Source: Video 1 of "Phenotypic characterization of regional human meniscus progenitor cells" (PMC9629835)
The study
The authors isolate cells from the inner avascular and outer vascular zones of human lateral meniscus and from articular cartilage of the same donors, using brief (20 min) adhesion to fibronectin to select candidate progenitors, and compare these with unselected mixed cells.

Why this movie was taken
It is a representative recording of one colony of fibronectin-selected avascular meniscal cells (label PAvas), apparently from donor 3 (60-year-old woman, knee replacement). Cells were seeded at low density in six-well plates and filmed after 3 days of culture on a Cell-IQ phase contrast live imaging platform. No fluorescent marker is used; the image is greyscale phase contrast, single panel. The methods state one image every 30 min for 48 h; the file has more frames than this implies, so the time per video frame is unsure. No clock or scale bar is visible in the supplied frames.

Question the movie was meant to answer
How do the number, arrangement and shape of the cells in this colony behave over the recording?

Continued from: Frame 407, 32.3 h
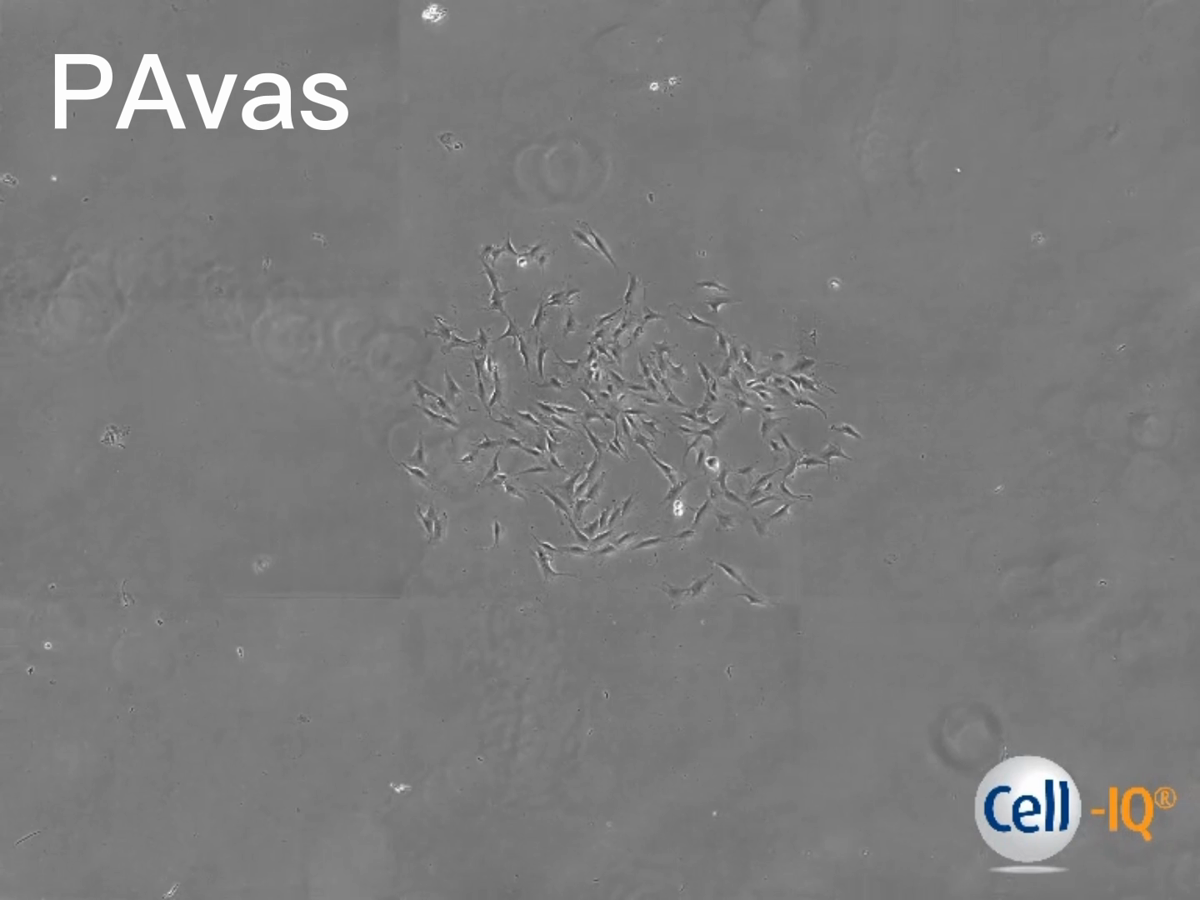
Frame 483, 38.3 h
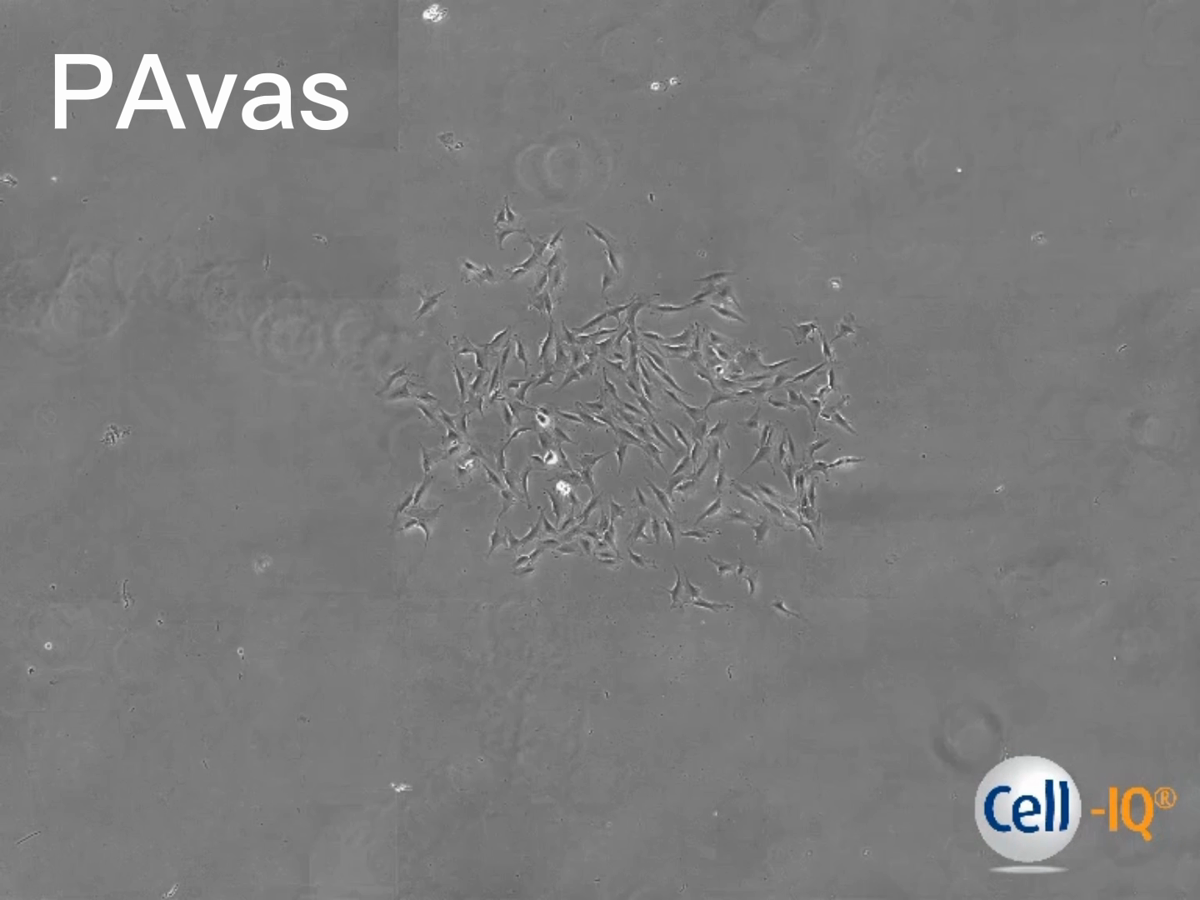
The colony keeps dividing while its centre realigns, so spindle order forms, breaks and forms again. The loops seen at 32.3 h give way to neighbouring spindles lying side by side, clearly so from about 35.3 h, and by 38.3 h a broad stream fans from the upper centre toward the lower flank. Contact guidance among crowded, crawling cells probably restores alignment whenever crawling or division disrupts it.

Rounding remains patchy: about six sites at 33.3 h, three along the lower margin and flank at 37.3 h, and three in the interior at 38.3 h. Most resolve within half an hour, probably by mitosis. The small upper-margin cell stays bright and round until about 33.3 h, then becomes teardrop-shaped and remains a compact attached body without fragmenting, so slow respreading fits better than death.

Attached cells now number about 210, with no clear slowing despite crowding. The group still detached below the island divides on its own: two of its cells are rounded at about 36.2 h. Small groups advance at the upper margin, and the footprint widens by about 15 per cent.

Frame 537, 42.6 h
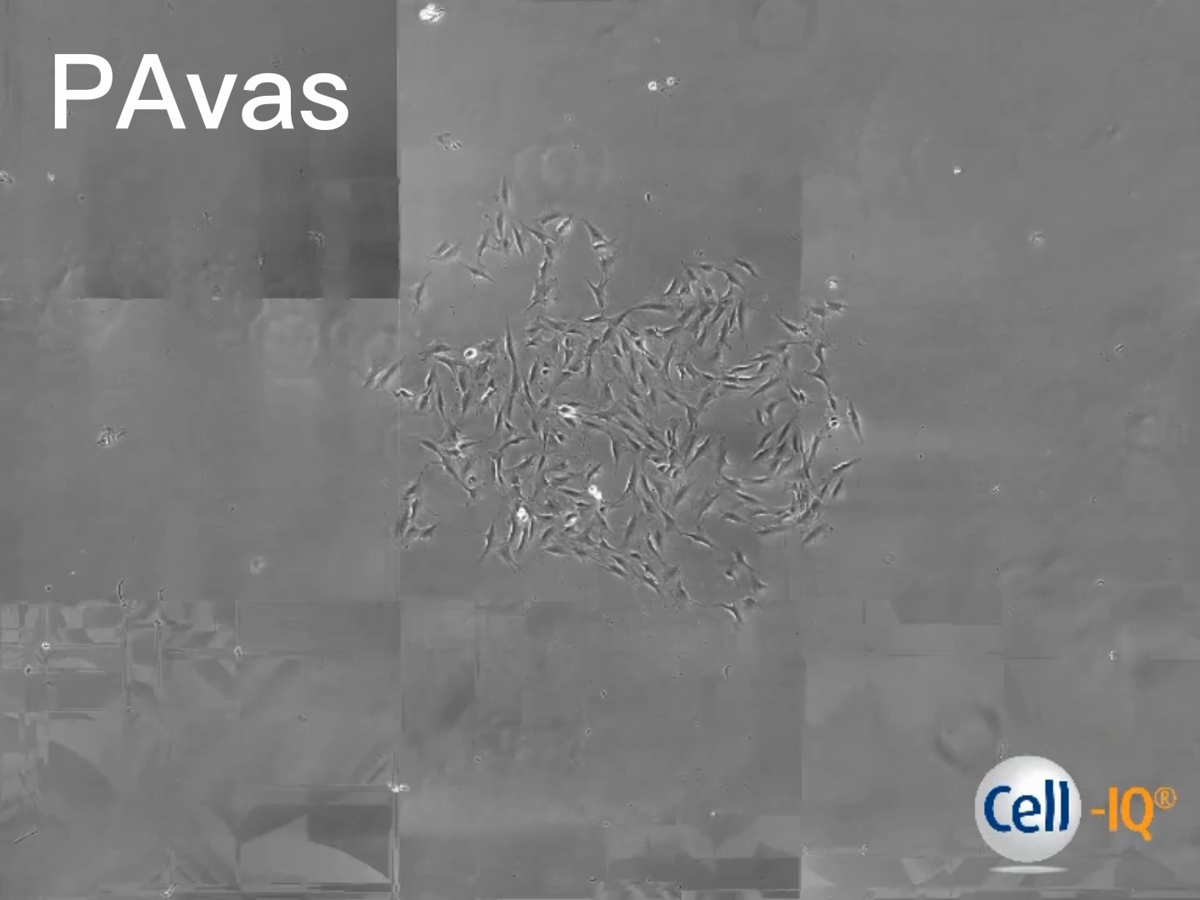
The colony is still proliferating at its dense stage, with rounding spread across interior and margin. The three rounded interior cells at 38.3 h have mostly given way to attached spindles by 39.0 h, and a rounded body on the lower flank at 39.0 h is replaced by a few attached spindles by 40.5 h, which fits mitosis. One to three sites are rounded at most later times, then about four at 42.6 h. Attached cells number roughly 245, with no evident slowing, though overlap now makes counting less secure.

The central stream holds until about 40 h and then frays into shorter groups, while spindles at the upper far margin line up side by side. This suggests that neighbours guide one another locally and briefly rather than across the whole colony. A cell-poor pocket stays open beside the stream, so filling is uneven.

The lower edge advances toward the detached group as a chain of spindles that reaches it by about 40.5 h, but several of the outlying cells still lie beyond a gap at 42.6 h. Outlying cells above rearrange into an arch, probably by continued crawling.

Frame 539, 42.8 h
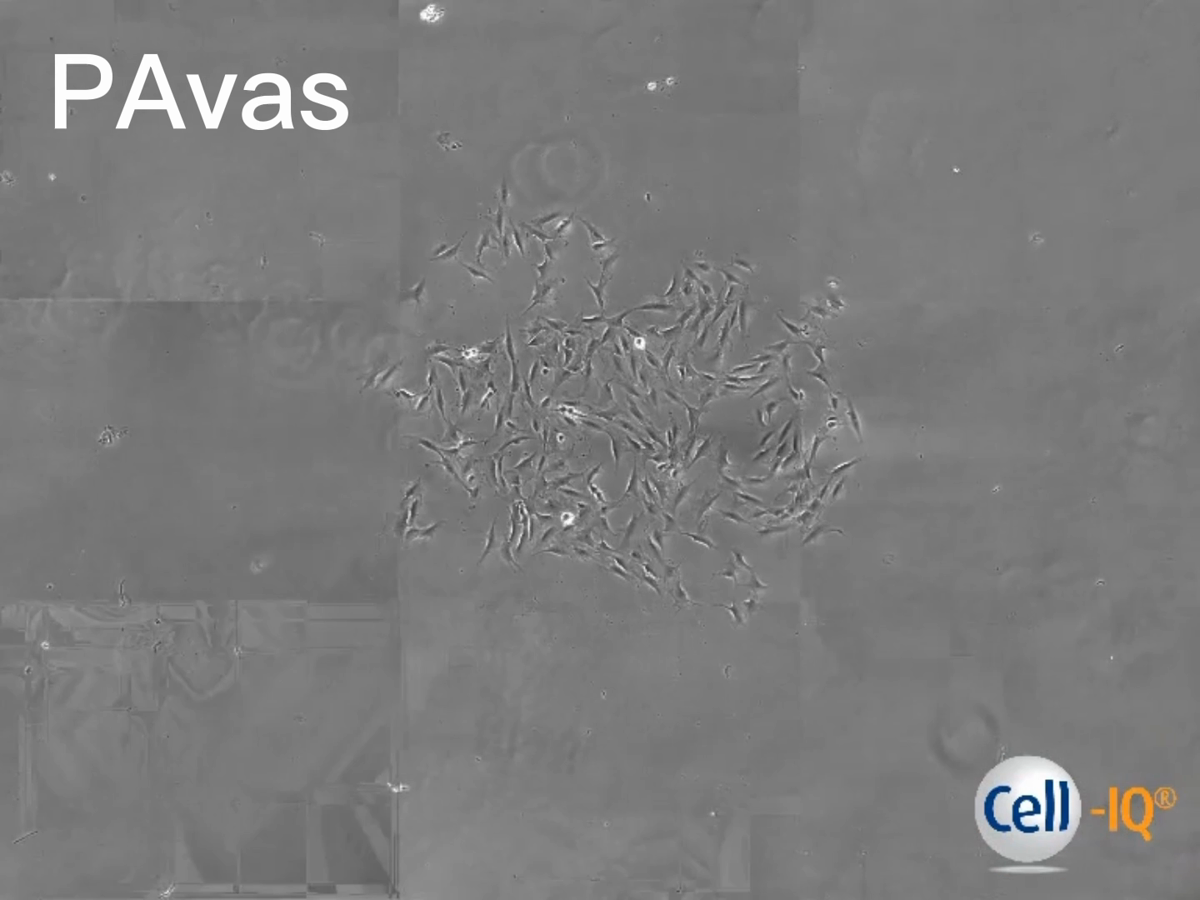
The colony catches several cells at successive stages of division, which strengthens mitosis as the reason for the rounding at 42.6 h. Near the flank facing the open substrate, a single smooth sphere becomes two touching bright bodies, as expected when the actomyosin ring closes. At the lower margin, a lobed bright body gives way to slender spindles lying side by side, and two bright bodies in the interior flatten into narrow attached cells, probably daughters rebuilding focal adhesions. Meanwhile a cell in the upper centre rounds up, and a partly rounded one near the lower margin becomes compact and bright, so new cells seem to enter mitosis as others leave it.

Respreading within about 10 minutes would be quick, which again hints that the labelled clock runs short. Neighbouring spindles shift only slightly, what remains of the streams and the open pocket persist, and any gain of a few cells is too small to change the estimate of roughly 245.

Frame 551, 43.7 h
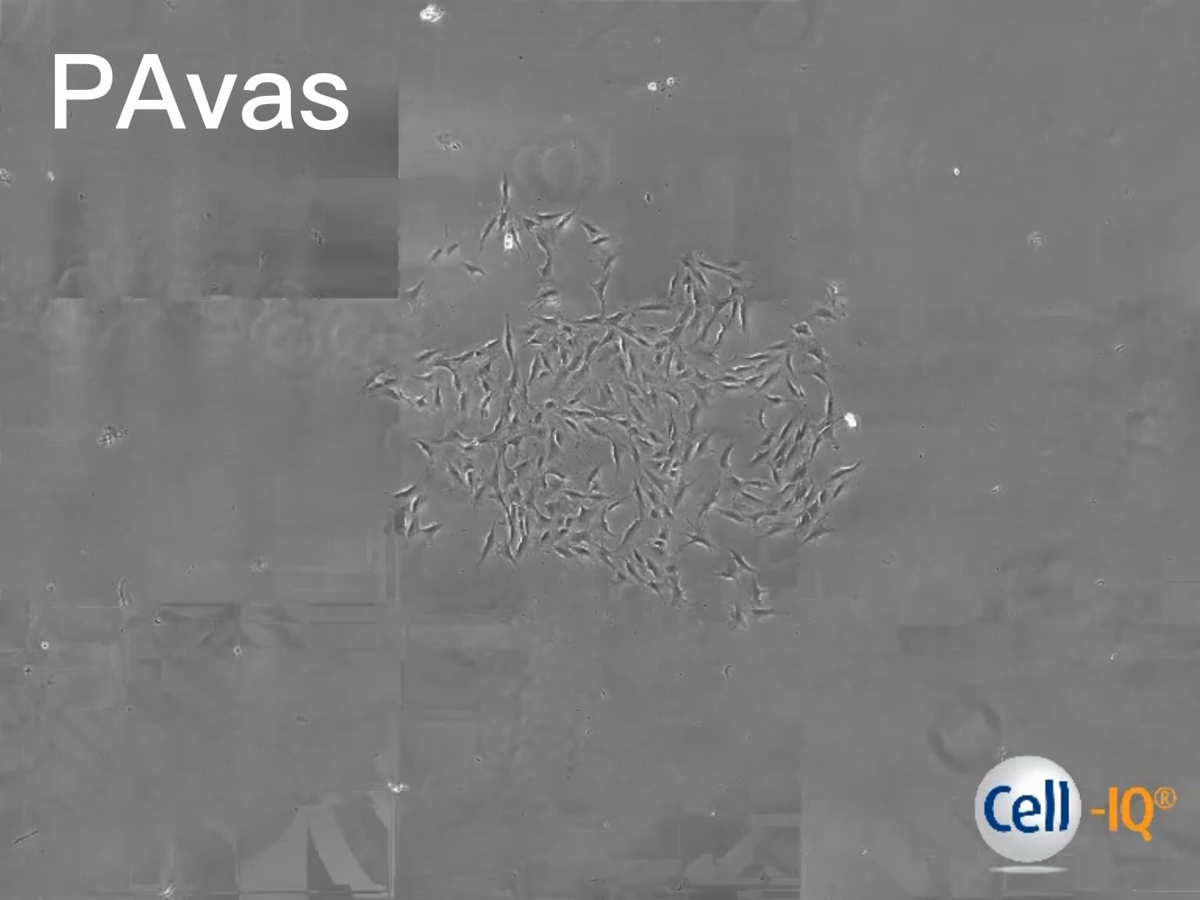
The colony is dividing steadily, and single cells can now be followed from rounding to reattachment. The smooth sphere in the upper centre becomes lobed at 42.9 h and then narrow, elongated cells by 43.1 h. At 43.2 h several more cells are round at once, on the open flank, in the centre and near the lower margin; those in the centre and near the lower margin become lobed or paired at 43.4 h and largely flatten by 43.5 h, as expected for cytokinesis and rebuilding of adhesions. At the end, one cell beneath the outlying arch and one at the far flank have gone from rounding to bright, paired or lobed bodies, so sparse and crowded cells both divide.

About nine sites round in under one labelled hour among roughly 250 cells, broadly consistent with a doubling time near 18 h on that clock and with no contact-related slowing yet. However, rounding to respreading within 20 to 30 labelled minutes is brisk against the 45 min average for mitosis in other cell lines (PMC5077699), so true doubling is probably slower. Short aligned groups and gaps persist, and the spindle shape returns after division.

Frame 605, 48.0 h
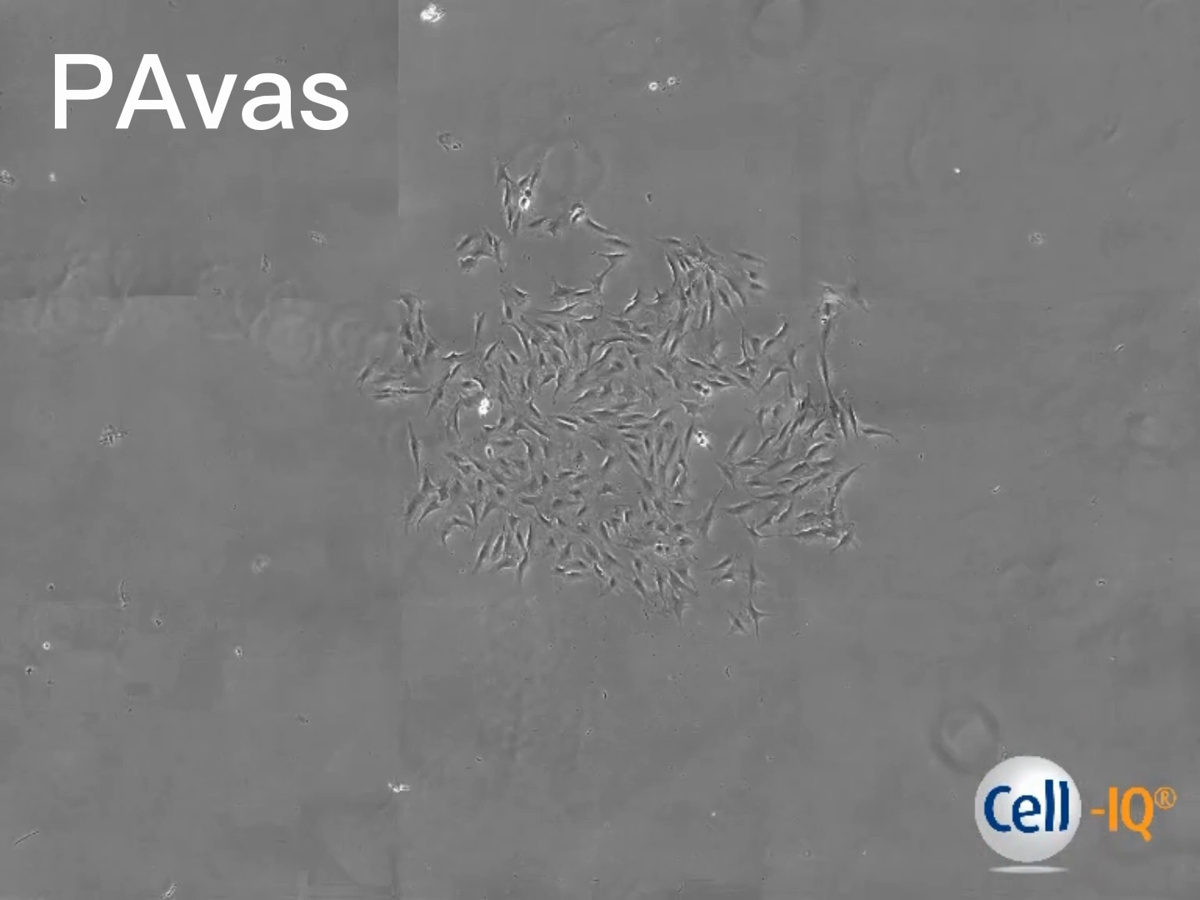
The colony ends the recording still dividing, but more slowly. The two divisions under way at 43.7 h have flattened by 44.4 h, and a bright body at the lower margin at 44.4 h is gone by 45.1 h, as expected when daughters rebuild adhesions. Rounding then falls to about half its pace per cell of the previous hours, before about five sites are rounded or paired at 48.0 h, both inside the island and among the outlying cells above. Attached cells number roughly 270, a gain of only about 20 in this interval. Crowding or spent medium could be slowing the cycle, but earlier quiet spells occurred at low density, so this may be another lull between bursts. Overall growth is about sixfold, or a doubling near 18 h on the labelled clock.

The cells spread more evenly through the central gaps, and the small group at the lower flank merges with the island, probably by crawling as well as division. Beyond the lower edge, five or six cells remain detached. The arch breaks into separate clusters, and a pocket stays open. The central stream has dissolved, while spindles at the far flank and upper margin still align locally. They keep their shape through repeated divisions, which shows sustained proliferation but does not prove progenitor identity.

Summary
These fibronectin-selected meniscal cells grow by combining adhesion, crawling and division. Spread spindles and small stars crawl, probably by actin-driven protrusion, and periodically give up that shape to round, split and reattach. About 40 to 45 cells at 0.0 h became about 60 by 8.1 h, 130 by 26.2 h, 245 by 42.6 h and 270 by 48.0 h, so the colony doubled on average about every 18 labelled hours. Roughly 230 brief roundings were detected, about as many as the cells gained, and most of those sampled show a sphere, then a pair or lobed body, then attached cells. Division therefore explains the growth without much loss or immigration. The bright, rounded phase usually lasts only 10 to 20 labelled minutes, against an average mitosis of 45 min in other cell lines (PMC5077699), so the clock probably runs short, perhaps two- to threefold, and true doubling is slower.

Crawling kept rearranging neighbours. Central spindles formed streams by 26.2 h, broke into loops around gaps by 32.3 h, realigned by 38.3 h and frayed again after about 40 h, probably through contact guidance opposed by movement. The occupied area grew roughly threefold. At first it kept pace with cell number; later number rose faster, so the interior became about twice as dense. Division continued to the end, but slowed after 43.7 h.

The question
The movie answers this partly. Number is clear in direction: the 0.0, 8.1, 26.2, 42.6 and 48.0 h frames show about a sixfold rise, though overlap makes late counts rough and the uncertain frame interval makes the rate provisional. Arrangement is clear: a loose island becomes a larger, denser one with local, reversible streams (26.2, 32.3 and 38.3 h), open gaps and outlying groups. Shape is answered qualitatively: cells stay mostly spindle-shaped or stellate, more uniformly spindle-shaped when crowded, with transient rounding. The paper's companion movies of selected vascular meniscal and cartilage cells also show colonies growing several-fold, so such growth is not special to avascular cells; without unselected cells, none can show that selection caused it, nor establish progenitor identity or clonality.

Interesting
First, division comes in waves. Rounding per cell was high in the first 4 h, around 12 to 18 h and again around 26 to 34 h, with quieter spells between and a lull from 43.7 h. Shared ancestry may keep cycles partly in step and fade with each generation. The clustering is only modestly stronger than chance would give, so confidence is low to moderate. Lineage tracking with a FUCCI cell-cycle reporter, compared with randomised division times, would test this.

Second, spindle alignment forms, breaks and recovers locally. Crowding may align cells while crawling and mitosis disrupt them, perhaps relevant to fibre organisation in tissue. I am fairly confident of the pattern, but not the cause. Measuring local orientation against density, with division blocked or myosin inhibited, could separate the causes.

Third, the colony remains together although contacts are short-lived and empty substrate surrounds it. Some stray groups rejoined the island, but five or six cells below it were still separate at 48.0 h. Deposited matrix, attraction between cells or simply slow, undirected crawling could explain this. Confidence in cohesion is moderate, but low in any mechanism. Track simulations, fibronectin staining and cadherin or integrin blocking would discriminate.

